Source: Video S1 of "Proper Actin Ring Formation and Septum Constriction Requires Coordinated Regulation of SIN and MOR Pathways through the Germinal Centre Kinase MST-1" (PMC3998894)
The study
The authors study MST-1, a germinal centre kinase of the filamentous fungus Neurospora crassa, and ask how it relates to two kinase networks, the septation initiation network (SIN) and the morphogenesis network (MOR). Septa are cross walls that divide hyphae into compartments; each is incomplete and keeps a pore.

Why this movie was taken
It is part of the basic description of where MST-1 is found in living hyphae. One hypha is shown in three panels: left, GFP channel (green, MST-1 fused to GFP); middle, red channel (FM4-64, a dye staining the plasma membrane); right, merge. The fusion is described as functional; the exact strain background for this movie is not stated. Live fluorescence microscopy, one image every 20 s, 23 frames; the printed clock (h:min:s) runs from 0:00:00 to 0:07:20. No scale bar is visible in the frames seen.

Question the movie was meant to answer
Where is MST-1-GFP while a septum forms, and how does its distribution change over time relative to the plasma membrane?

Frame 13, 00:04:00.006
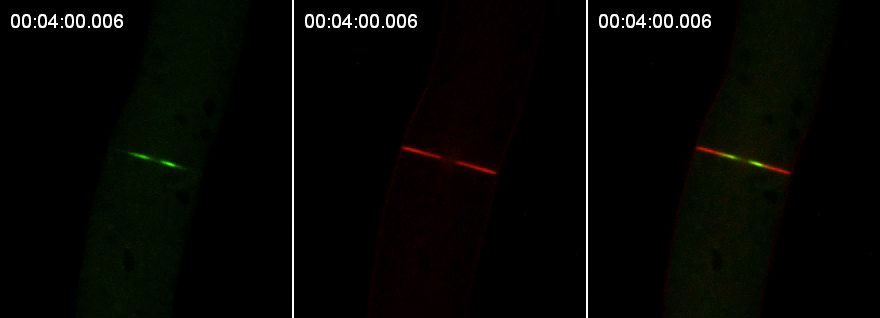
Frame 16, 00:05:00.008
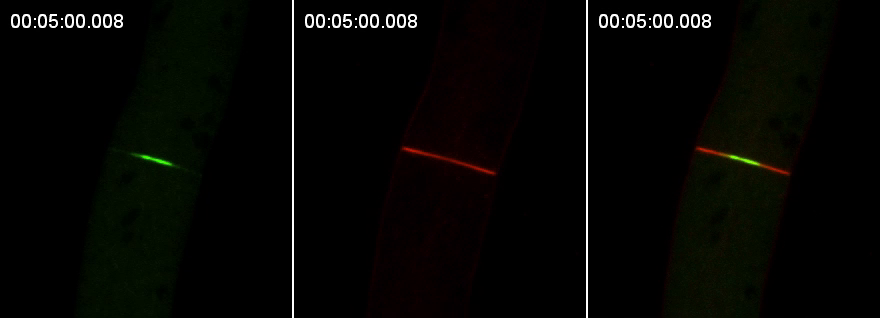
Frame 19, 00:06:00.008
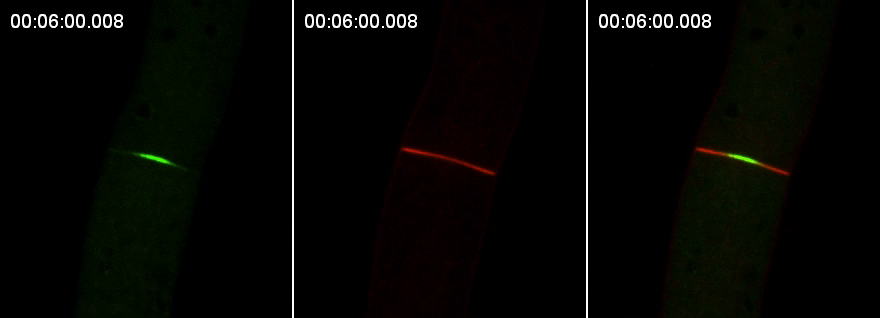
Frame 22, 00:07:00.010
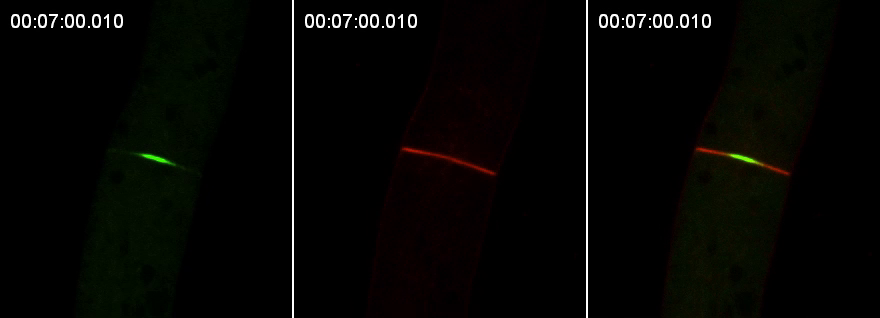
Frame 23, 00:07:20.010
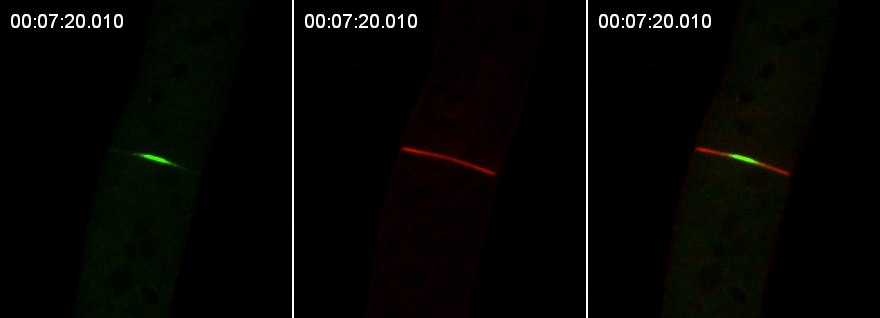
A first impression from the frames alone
Septum bows just as visible closure ends, overshoots at 6:20, partly recoils and stays bowed. Seen: the septum is nearly straight through ingrowth, starts to bow around 5:00-5:20 when the FM4-64 dip disappears, reaches almost 4% of the hyphal width at 6:20, and relaxes to a little under 3%. Both channels show the bow. Inference: the timing suggests that the nearly closed wall begins to resist flow and so feels a pressure difference between compartments, making it a gauge of when the septum becomes an effective barrier. An alternative is buckling: for a shallow arc, a 3% bow needs only about 0.2% extra length, so slight continued wall insertion within fixed flanks could produce the lasting bow, with pressure adding the transient overshoot.

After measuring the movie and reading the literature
New fungal cross walls bow as they close
In two filmed fungal threads, new cross walls bent to one side as their opening narrowed and stayed bent; unequal pressure on the two sides is the likely cause but was not tested.

What cannot be said comes first: pressure and flow were not measured, no mst-1+ repeat with a membrane dye exists among these movies, and attempts to read flow direction from moving organelles failed. The cause is therefore inferred.

What is seen: a Neurospora septum grows inward as an annular wall. Here the two half-walls are collinear while the opening is wide, then tilt together toward the upper compartment. Mid-wall displacement is 0.7% of wall width at 4:20, 1.3% at 5:00, 3.9% at 6:20 and 2.7% at 7:20. Both channels show it, the wall ends hold still, and the tracing error is about 0.2 px, so the bow is real.

Two parts of the first reading change. The tilt starts at 3:20-4:00, with 30-20% of the width still open, although most of the bow follows loss of the visible gap. The overshoot is a single high frame in a fluctuating series.

Counting all measurable septa, the bow grows with closure clearly in 2 of 5, in 2 hyphae: this one and S3 in Video S4, a strain lacking MST-1. S2 bows the same way but was tilted early; the fourth septum bows only late; S1 closes almost flat. Abnormal BNI-1 structures touch several of these walls. Thus bowing can occur without MST-1, but it is not universal.

The leading explanation is pressure: a narrowing opening resists flow, so a thin wall should yield toward the lower-pressure side. In the same frames cytoplasmic GFP becomes unequal across the septum (upper/lower 0.98 to 0.82; 0.89 near the wall with organelles excluded). Against it, this ratio was already drifting, does not follow the bow frame by frame (r = 0.18), and may partly reflect focus or bleaching; hyphal width gives no clean signal. Buckling needs only 0.2-0.4% extra wall length, and remains open.

The source paper's text and Figures 1-3 and S4 do not mention or plot curvature. The nearest known result is a Zymoseptoria septum bending toward a laser-ruptured cell (PMC5656841). What remains new is a bow during normal construction without deliberate wounding, in two clear septa. It is a new case of a known kind. The deciding test is fast imaging of many wild-type septa with known tip and flow direction, followed by equalising pressure: an elastic bow should flatten, a grown-in shape should stay.

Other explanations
1. Buckling or growth between fixed ends. A 3.9% bow needs 0.41% extra length, 2.7% needs 0.19%. For: bow persists to the last frame; most of it develops after the visible gap is gone. Against: half-walls tilt slightly while the centre is still open; partial reversals. Untested. Probability 0.25 alone, and compatible with pressure as the fixing step.
2. Pull by ring remnant or cytoskeleton, or one-sided wall deposition. For: in Video S4 abnormal BNI-1 structures attach near the right end of S3 and between S1 and S2, and heavy BNI-1 signal covers the fourth septum. Against: none is visible in the main movie, though MST-1-GFP would not show actin. Probability 0.18.
3. Imaging artefact. Against for the bow: fixed ends, two channels, no repeated frames, red unsaturated (green saturates at the septum in some frames). Probability 0.02 for the bow; about 0.4 that focus or bleaching makes a sizeable part of the brightness change.
4. Oblique insertion of the half-walls. Against: collinear within about 0.6 deg at frames 5-10. Probability 0.05 here; possible for S2.

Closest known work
Nearest, opened: PMC5656841, Zymoseptoria tritici; septum bends toward a laser-ruptured cell, read by the authors as a pressure gradient. Same: septum deflection as a pressure sign. Different: wounded cell and mature plugged septum. What is left as new: a bow arising in hyphae not deliberately wounded, during normal constriction, timed against opening size, seen clearly in 2 septa.
Also opened: PMC4011870, Neurospora septum development, word search found no bow, bulge or pressure in body text; PMC2694278, commentary on fast streaming through Neurospora pores, no septum shape; PMC12069525, tipward flow through open septa in Trichoderma, returned passages do not mention bowing; PMC10023807, plugging against turgor, no bending found.
Not opened, abstracts only: PMC5519613, PMC2695808 (septal closure separates compartments).

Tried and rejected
Flow direction from green-red displacement: correlation peaks near zero, within panel alignment; no direction. Matching dark objects over 20 s: shifts scatter in sign. Object persistence before and after closure: 0.03 to 0.15 above, 0.15 to 0.18 below; unconvincing. Bow against brightness ratio, frames 17-23: r = 0.18. Hyphal width: noisy, low also in frames 7-8. Video S4: S1 mostly below 1.5%; fourth septum is near 0 at 23-27 min and 3-5% at 29-35 min, values before about 17 min are tracker noise; S3 right end not traceable after about 13 min. Cytoplasm step across the S4-movie septa was not measured. Videos S2, S3, S5: unsuitable.

